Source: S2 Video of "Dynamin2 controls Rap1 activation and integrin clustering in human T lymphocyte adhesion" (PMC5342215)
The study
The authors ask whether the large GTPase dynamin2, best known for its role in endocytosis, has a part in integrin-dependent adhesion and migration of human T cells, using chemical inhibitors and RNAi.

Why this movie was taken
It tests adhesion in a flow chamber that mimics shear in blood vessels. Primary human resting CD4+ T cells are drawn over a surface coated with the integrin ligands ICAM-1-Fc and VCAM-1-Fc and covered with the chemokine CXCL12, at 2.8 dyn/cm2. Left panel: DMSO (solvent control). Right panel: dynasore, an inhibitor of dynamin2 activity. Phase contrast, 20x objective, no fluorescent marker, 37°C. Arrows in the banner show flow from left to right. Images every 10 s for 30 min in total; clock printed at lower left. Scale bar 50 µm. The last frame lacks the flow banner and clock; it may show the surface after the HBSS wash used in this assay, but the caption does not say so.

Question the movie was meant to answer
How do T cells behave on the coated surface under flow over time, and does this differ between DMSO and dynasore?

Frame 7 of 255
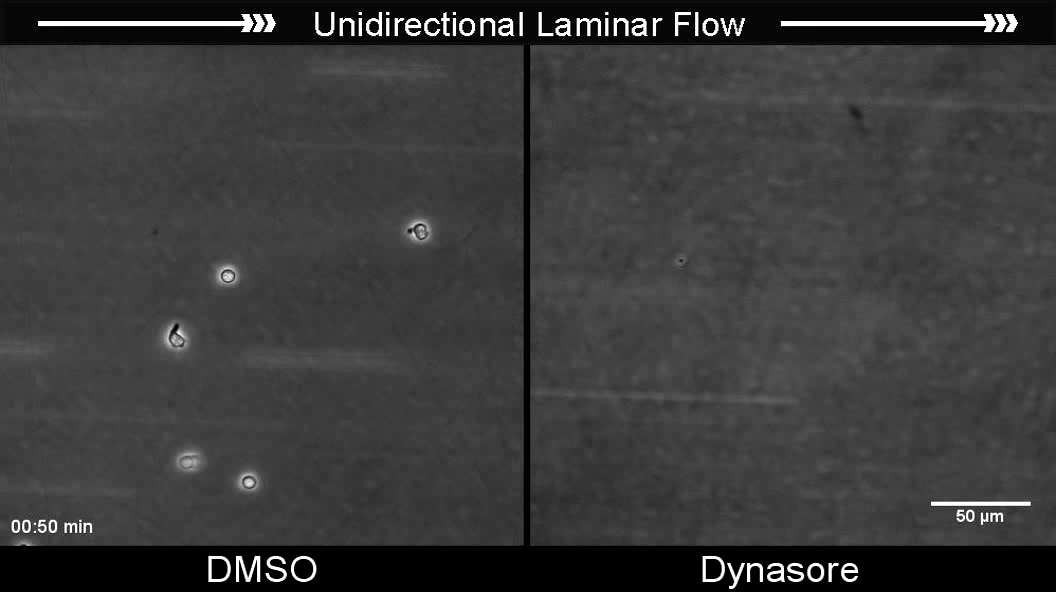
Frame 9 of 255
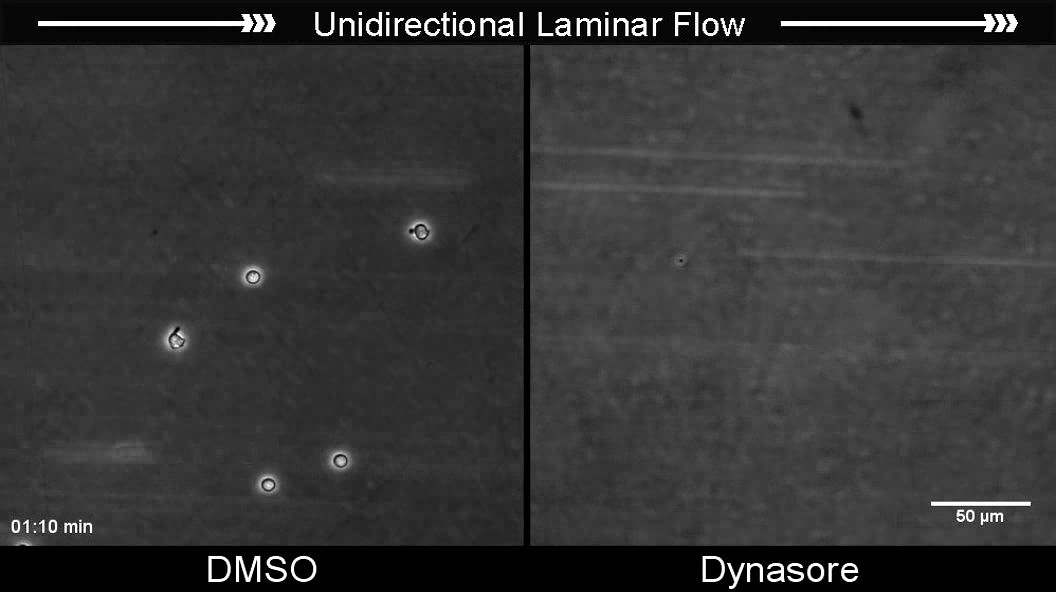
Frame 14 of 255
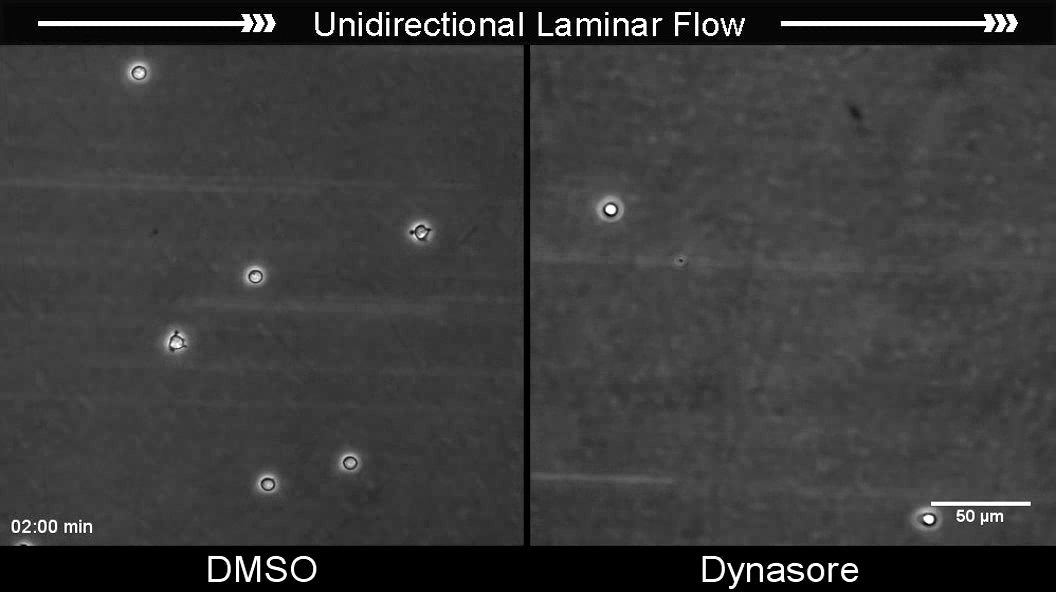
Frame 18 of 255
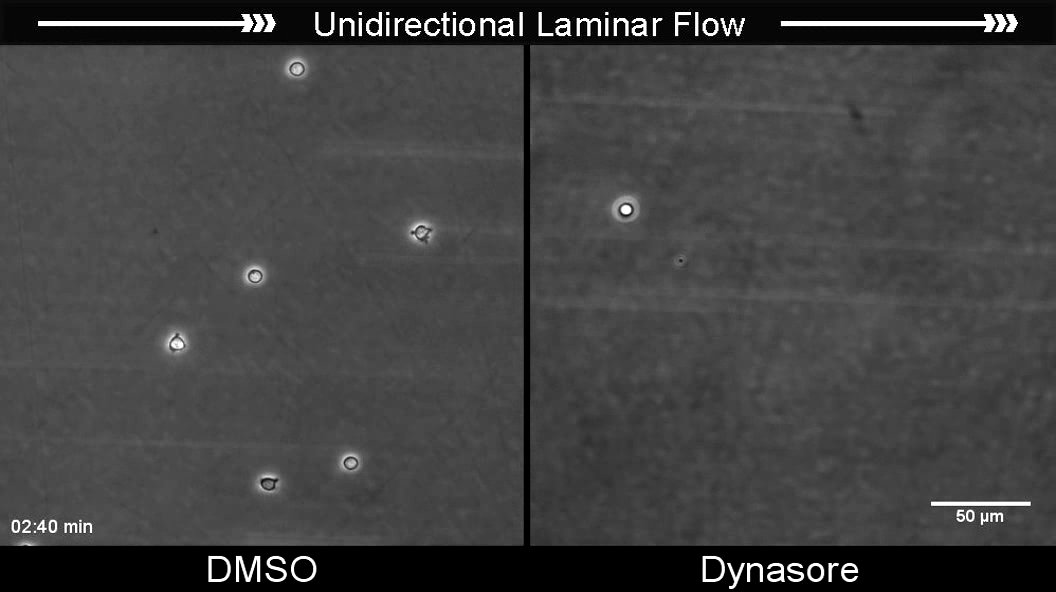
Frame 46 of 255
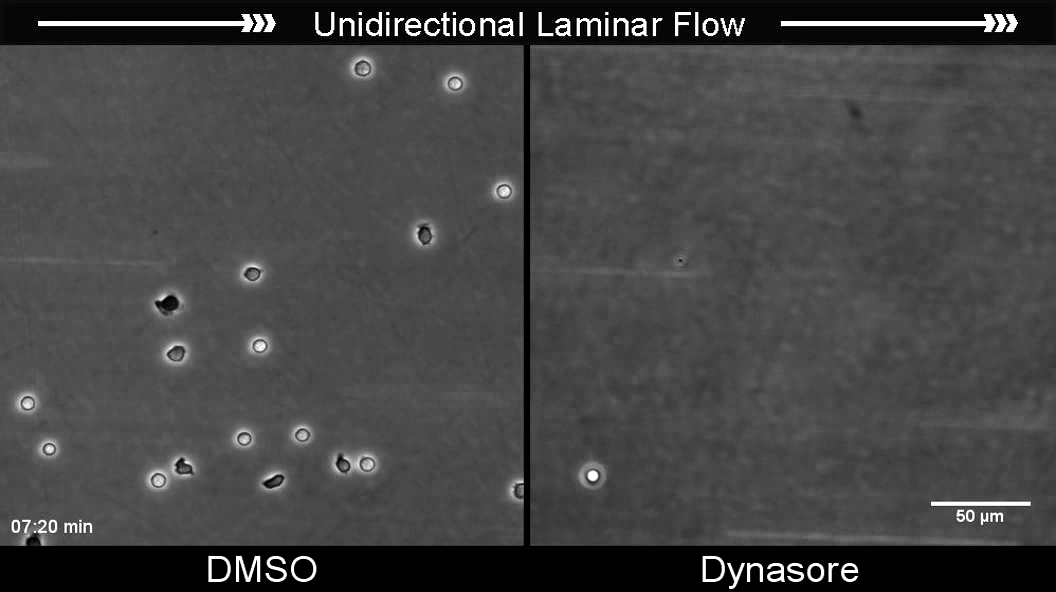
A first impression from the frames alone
One of the first arrested control cells holds for nearly 29 minutes without ever fully flattening. Seen: this cell slips at first, stops by about 1:30, and an apparently identical cell stays close to that place until 30:00. It turns grey with a small nub around 7-11 min, goes round again for several minutes, then becomes irregular or lobed from about 22 min, but never turns into a broad dark cell. It drifts only slowly, slightly upstream, while other control cells stay fixed. Inference: long shear-resistant arrest does not need full spreading, so failure to spread cannot by itself explain why dynasore-treated cells let go. The defect would then lie in bond number, affinity or anchorage before spreading. This separates two steps that the DMSO/dynasore contrast otherwise merges.

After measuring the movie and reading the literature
A barely flattened T cell resists flow
One untreated T cell stayed on the coated surface for about 28 minutes of flow without flattening widely, and in this one movie control cells that still looked unspread slipped or let go far less often than similar-looking dynasore-treated cells, which fits the paper's own view that the drug weakens integrin attachment and not just cell spreading.

First, what could not be tested: this movie holds no measure of contact area, bonds or integrins, and the paper's other movies opened have no flow. The cause is therefore inferred.

The observation holds. A round control cell slips into the centre of the field, stops by about 1:30, and is the same cell at 30:00, found in 174 of 174 frames. It becomes grey with a small nub, rounds up for several minutes, and ends lobed, but never becomes broadly dark. It creeps about 9 µm upstream and 7 µm sideways while the background stays still to the end. One detail is wrong: other control cells do not stay fixed. Their median net move over 10 min or more is about 11 µm (42 tracks), ordinary crawling for CD4 T cells on these ligands.

One cell cannot carry the inference, and this one does flatten a little. So I counted unspread, isolated cells that had been still for one interval. Controls slipped or let go 8 times in 204 cell-minutes (67 tracks), treated cells 9 times in 13.8 (13 tracks). Viewing all 17 events removed one false control event, and showed that several in both panels are slips, not losses. Five minutes after a first round arrest, 49 of 64 control contacts were still tracked and 0 of 9 treated ones. The treated rate was higher in all 36 threshold settings. So in this movie visible spreading is not the whole difference.

Several measurements limit this. Asking for longer stillness leaves 2-5 treated cells and 1-2 treated events, so slow rollers caught in a pause remain a live rival. Dark control cells had no events in 257 cell-minutes, so spreading may add strength. One always-round control slid 34 µm and was dislodged. Panel brightness differs, and phase contrast cannot show the footprint.

The paper already prints most of the conclusion. Treated cells fail to pass from rolling to firm adhesion; actin inhibitors abolish spreading but not static adhesion; the Discussion argues from rounded adherent cells that actin is not a strong cause and places the defect in valency, not affinity. A review separates durable arrest from spreading. What I did not find in print is the shape-matched rate under flow: a modest extension from one movie.

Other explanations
1. Hidden footprint: unspread-looking control cells have a wide contact that phase contrast cannot show. For: the grey phases suggest partial flattening, and nothing here measures footprint. Against: two controls stay ring-like for 11-20 min, which is weak. Not excluded, about 0.4; can be true together with the main explanation.
2. Selection: treated 'arrests' are pauses of slow rollers while control arrests are true stops. For: 10 s sampling; mean downstream step of treated round cells 1.6 px per 10 s against 0.3 in control; several treated events are jumps to a nearby place; the gap falls to 2 treated events in 8.3 cell-min when 3 still intervals are asked for. Against: the treated rate is higher in all 36 settings. About 0.45 as a contributor; this is nearly the paper's own statement that treated cells do not pass from rolling to firm adhesion.
3. Cell replacement or stage drift: excluded; <0.02.
4. Passive upstream drift: unlikely. Active crawling fits, as for CD4 T cells on ICAM-1 or ICAM-1/VCAM-1, although the 19 up and 13 down count is only a mild bias.
5. Panel optics: treated cells look brighter, so shape classes may not match exactly. It cannot make whole cells leave.

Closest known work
PMC5342215 (source, opened) is nearest: same logic that adhesion does not need spreading and that the dynamin2 defect is in valency; differs in being static and drug-based, with no survival of single contacts under flow. What is left as new is only the shape-matched slip-or-release rate under flow in one movie.
PMC3654224 (opened): review that separates arrest, durable arrest (2 min or more) and spreading as ordered steps, with normal spreading not found without normal durable arrest. Same separation; LAD-III cells, not dynamin2.
PMC6527389 (opened): CD4 T cells arrest, spread, then crawl upstream on ICAM-1 or ICAM-1/VCAM-1; explains the drift, but cells are tracked only from spreading onward.
PMC10651737 and PMC4686857: search results only, not opened.

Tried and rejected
Cell replacement (no gap in 174 frames). Stage drift (background registration at zero shift to the end). 'Other control cells stay fixed' (median net move 21 px). An unfiltered release count (0.14 versus 2.1 per min), dropped because it counted rolling cells. The reading that spreading does not matter, dropped because dark cells had no events. Calling every event a detachment, dropped because several are slips and one control event is a segmentation loss. A claim for long-settled contacts, dropped because only 2-5 treated cells remain under the strict filter. S3 and S4 have no flow; treated cells look round with CXCL12 while controls darken or elongate, so they cannot test shear resistance. Touching cells were left out of the rates.

